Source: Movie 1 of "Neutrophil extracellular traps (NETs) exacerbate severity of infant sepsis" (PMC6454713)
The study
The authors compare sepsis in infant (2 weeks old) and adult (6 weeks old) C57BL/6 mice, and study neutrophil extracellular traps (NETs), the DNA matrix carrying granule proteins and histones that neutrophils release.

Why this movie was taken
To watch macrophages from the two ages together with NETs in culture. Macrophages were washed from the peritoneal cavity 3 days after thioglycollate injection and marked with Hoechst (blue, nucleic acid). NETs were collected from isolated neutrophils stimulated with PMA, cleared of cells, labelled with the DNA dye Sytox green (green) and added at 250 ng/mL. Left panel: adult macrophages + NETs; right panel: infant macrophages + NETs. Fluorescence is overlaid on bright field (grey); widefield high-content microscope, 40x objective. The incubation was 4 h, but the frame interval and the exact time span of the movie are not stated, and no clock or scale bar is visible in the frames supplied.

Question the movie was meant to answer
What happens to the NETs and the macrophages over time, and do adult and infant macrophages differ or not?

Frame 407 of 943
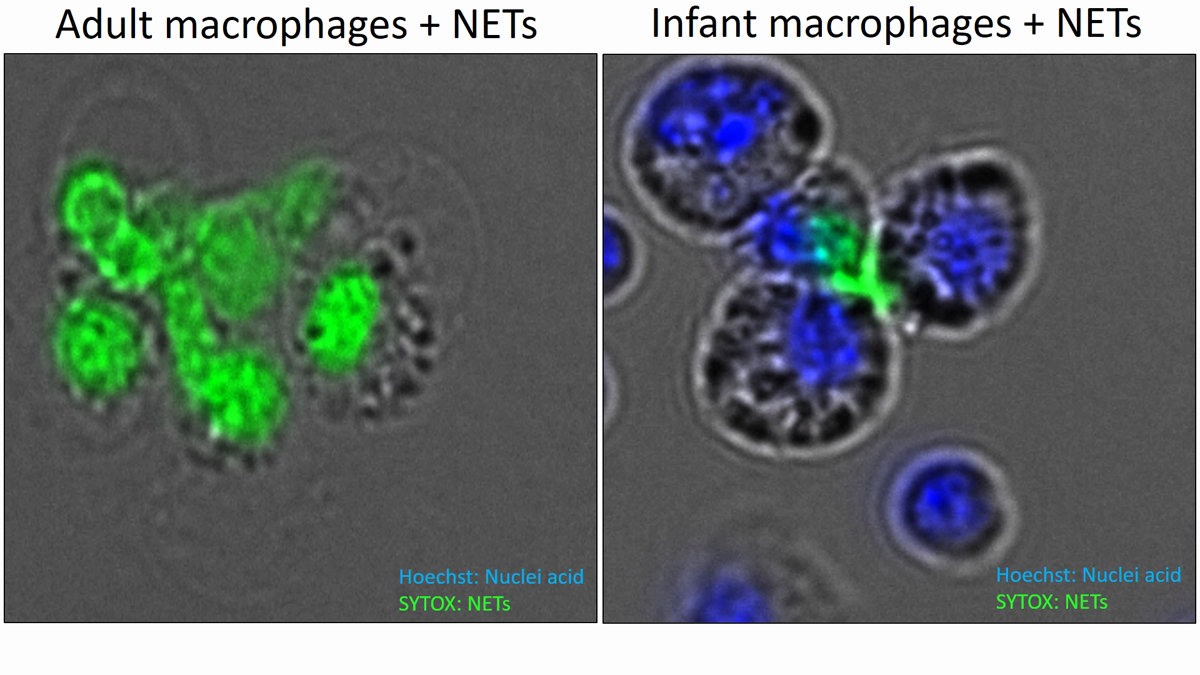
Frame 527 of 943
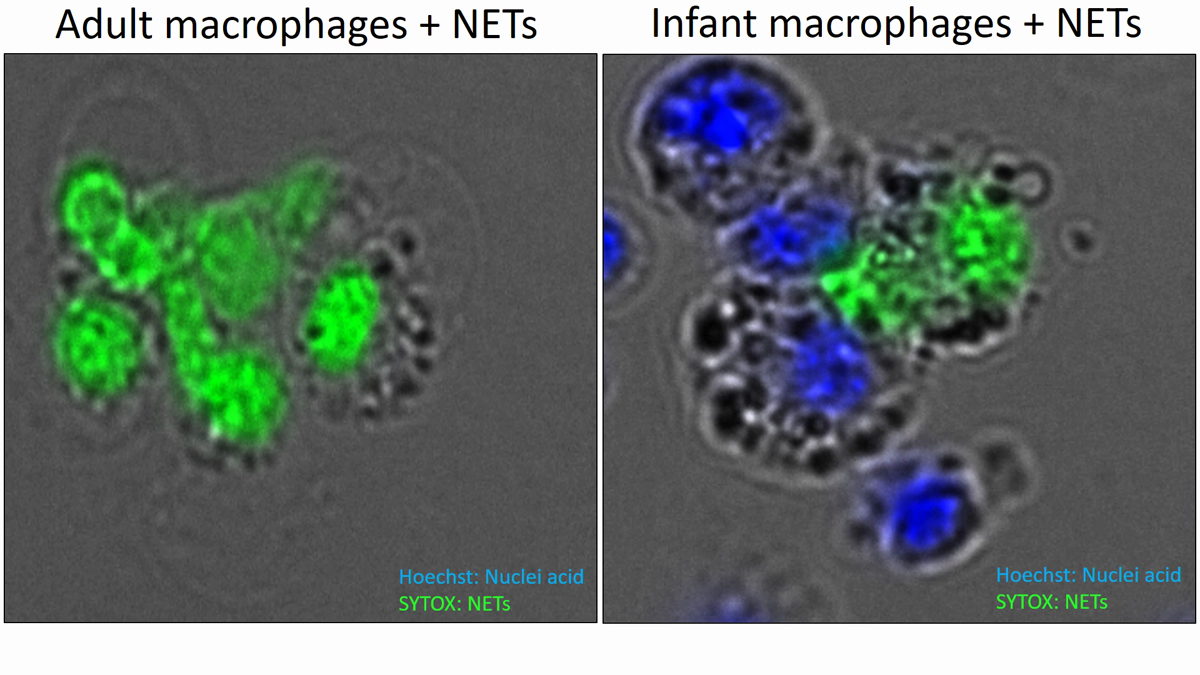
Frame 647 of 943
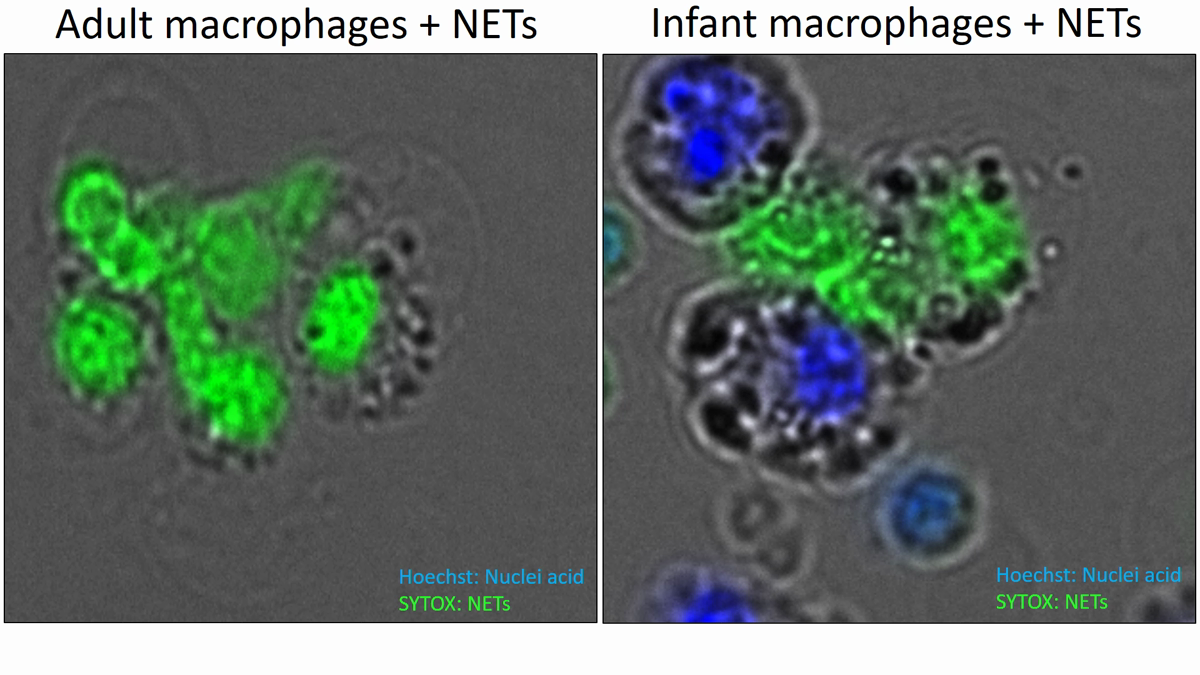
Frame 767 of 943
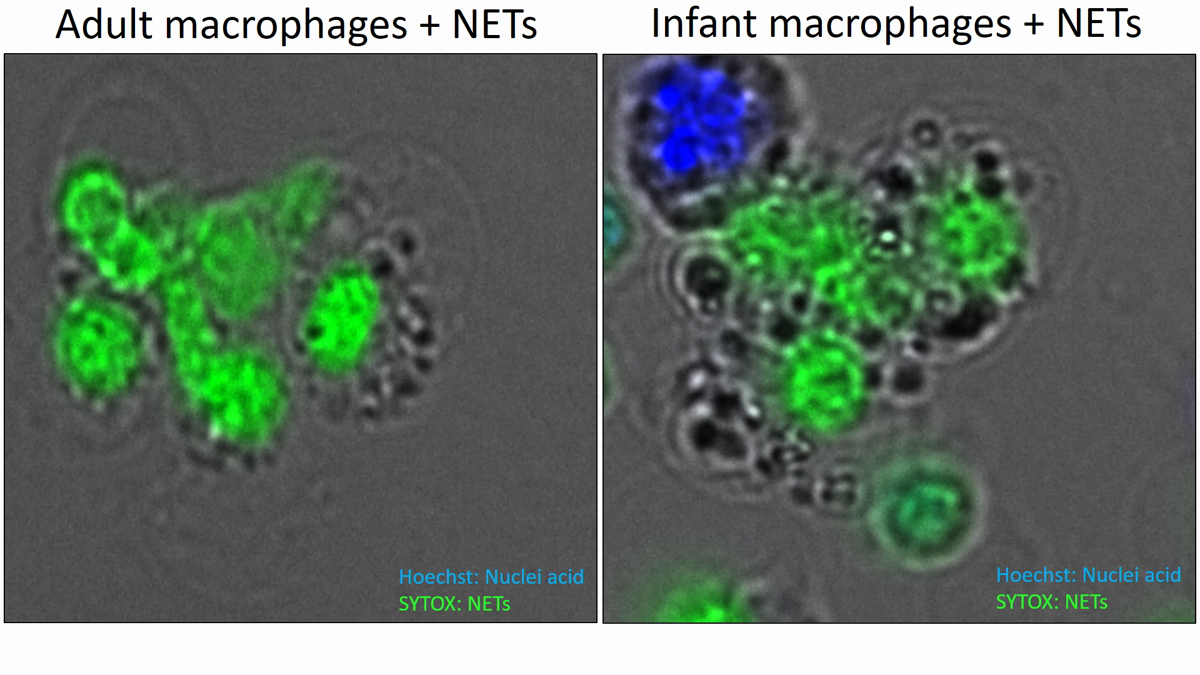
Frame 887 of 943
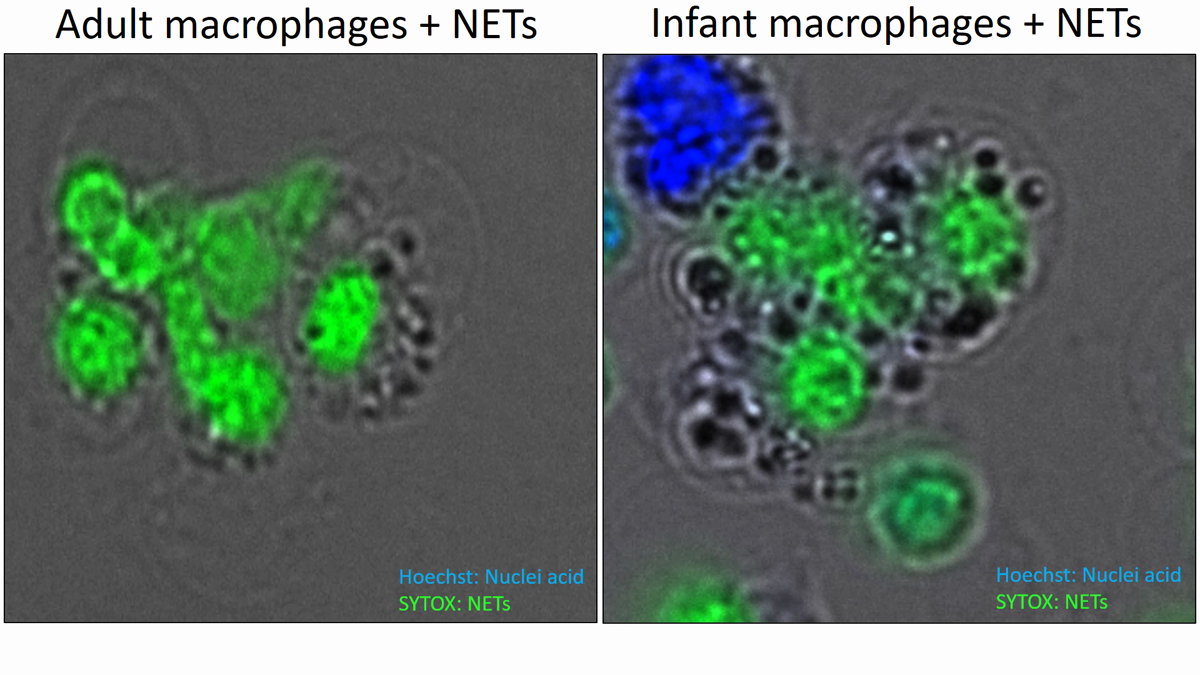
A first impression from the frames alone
A Hoechst-positive body excludes Sytox after its apparent host cell has lysed. Seen: from about frame 403 a compact body stays within the upper macrophage's outline. By frame 912 the main nucleus has exchanged Hoechst for Sytox, while this body keeps Hoechst and still excludes Sytox at frame 939. Established: Sytox stains DNA once the membranes around it leak, so a second nucleus in the same ruptured cytoplasm should stain. Inference: the body has its own intact barrier. It may be an engulfed cell sealed in a vacuole (efferocytosis, or one cell living inside another), or a cell attached above or below. This macrophage is also the last large one at the NET to die, but one cell cannot show whether its cargo matters.

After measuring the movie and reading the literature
A blue body stays dye-free as macrophage dies
In one of eight dying macrophages followed, a compact DNA-containing body inside the cell's outline stayed free of the dead-cell dye for about 20 minutes after the main nucleus had taken it up, so it probably had a barrier of its own; whether it was a swallowed cell or one lying above or below cannot be told from flat images.

What cannot be tested comes first. The file has no depth, no membrane or cell-type marker, no viability test and no no-NET movie, and an attempt to track the body from start to end failed where the blue channel saturates. So nothing here shows that the body is inside the macrophage, alive, or affected by NETs.

What is seen is one event among eight large lysed nuclei, four infant and four adult. Sytox reaches DNA only after membranes leak. The upper infant macrophage, the last large cell in view to lyse, takes up Sytox between frames 885 and 897 (3 to 124 grey levels) and loses Hoechst. A compact blue body touching its nucleus keeps Hoechst, and its green stays at 18-22 for ten images, about 20 minutes by the clock in Fig. S5C. None of the other seven leaves such a body.

Most of that green is the neighbour's glow. A haze model fitted on DNA-free ground predicts 12-16; the remaining 5-7 lies inside the scatter of DNA-free blocks (SD about 7) but is positive in every image, so a trace of dye is not excluded. Green is not hidden under strong blue, since both coexist elsewhere and on the body's edge.

One measurement speaks against a simple reading: two small round cells stained slowly, over 35-50 images, and one kept Hoechst. Slow entry therefore exists in this movie. Those cells still rose by 19 and 33 grey levels in ten images, while the body rose by less than 1 and its adjoining nucleus filled in two images. A separate barrier remains likely (about 85%).

Its place is open. A compact body is visible from about frame 373 and discrete at 743-763, which favours an engulfed cell or corpse (45%). A cell above or below (37%) would look much alike, and a smooth rim left after lysis fits it. A sealed host fragment or slow staining has 15%, display 3%. The body hardly moves after lysis.

The passages read do not report it. Fig. S5C, the only figure of this experiment, ends before the event; Figs S4 and 2 show other assays. The nearest paper opened shows macrophages engulfing live cells whose membranes stay intact, but only after strong stimulation. What would be new is an inclusion staying sealed through its host's lysis; this is one unproven candidate, a new case of a known kind.

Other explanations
1) A separate intact cell above, below or stuck to the macrophage, about 37%. For: small round cells are in the field; a smooth rim remains around the body. Against: no second outline seen before lysis; the two small cells traced had both leaked by this time, which is weak evidence.
2) Part of the macrophage (second nucleus or lobe in a resealed fragment) or very slow staining, about 15%. For: two small cells stained slowly, one keeping Hoechst; a small positive green residual; merging with the nucleus during saturation. Against: those cells rose 18.6 and 32.5 in 10 images, the body under 1; the body touches a nucleus that filled in 2 images.
3) Display artefact, about 3%. Against: blue and green coexist elsewhere and on the body's edge.
4) Cargo delayed this macrophage's death, or NETs caused it: untested, one cell, no control.

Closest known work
NEAREST, opened in part: PMC5552246: macrophages given CpG DNA, IFN-gamma and anti-IL-10R engulf live cells (29.9% of macrophages), and engulfed myeloid cells kept intact plasma membranes. Same: an intact cell inside a macrophage. Differs: cell-in-cell proven and counted there; no host lysis in the passages read; unstimulated macrophages did not engulf live cells there, which weakens the live-cargo reading here. What is left as new: an inclusion staying sealed through its host's lysis, seen once and not proven to be inside.
PMC10611922 (opened in part): pyroptotic macrophage-line corpses admit propidium iodide but retain organelles. Differs: organelles, not a nucleated cargo.
PMC6494422 (opened in part): neutrophils leave megakaryocytes intact; megakaryocyte host.
PMC5319838 (opened in part): M. tuberculosis outlasts dead, dye-positive macrophages; bacterial cargo.
PMC9102690, PMC10418304 (not opened, search openings only): entosis.

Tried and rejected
Green hidden by saturated blue (rejected). Slow staining (no rise in the body over 10 images, against 18.6 and 32.5 in two slowly staining small cells; less likely, not excluded). Haze alone: model leaves +5 to +7, inside the null spread but always positive. Automatic tracking 373-893 (failed). Motility as a sign of life (none after lysis). The middle infant cell's staining time and the bottom-edge cell could not be used, the first because NET lies in its box, the second because no signal was found in its box. Faint second blue patch at the right edge, 893-923, fades by 939 and its box carries green 47-75, so not a second case. Searches found no nucleated cargo outliving a lysed macrophage.

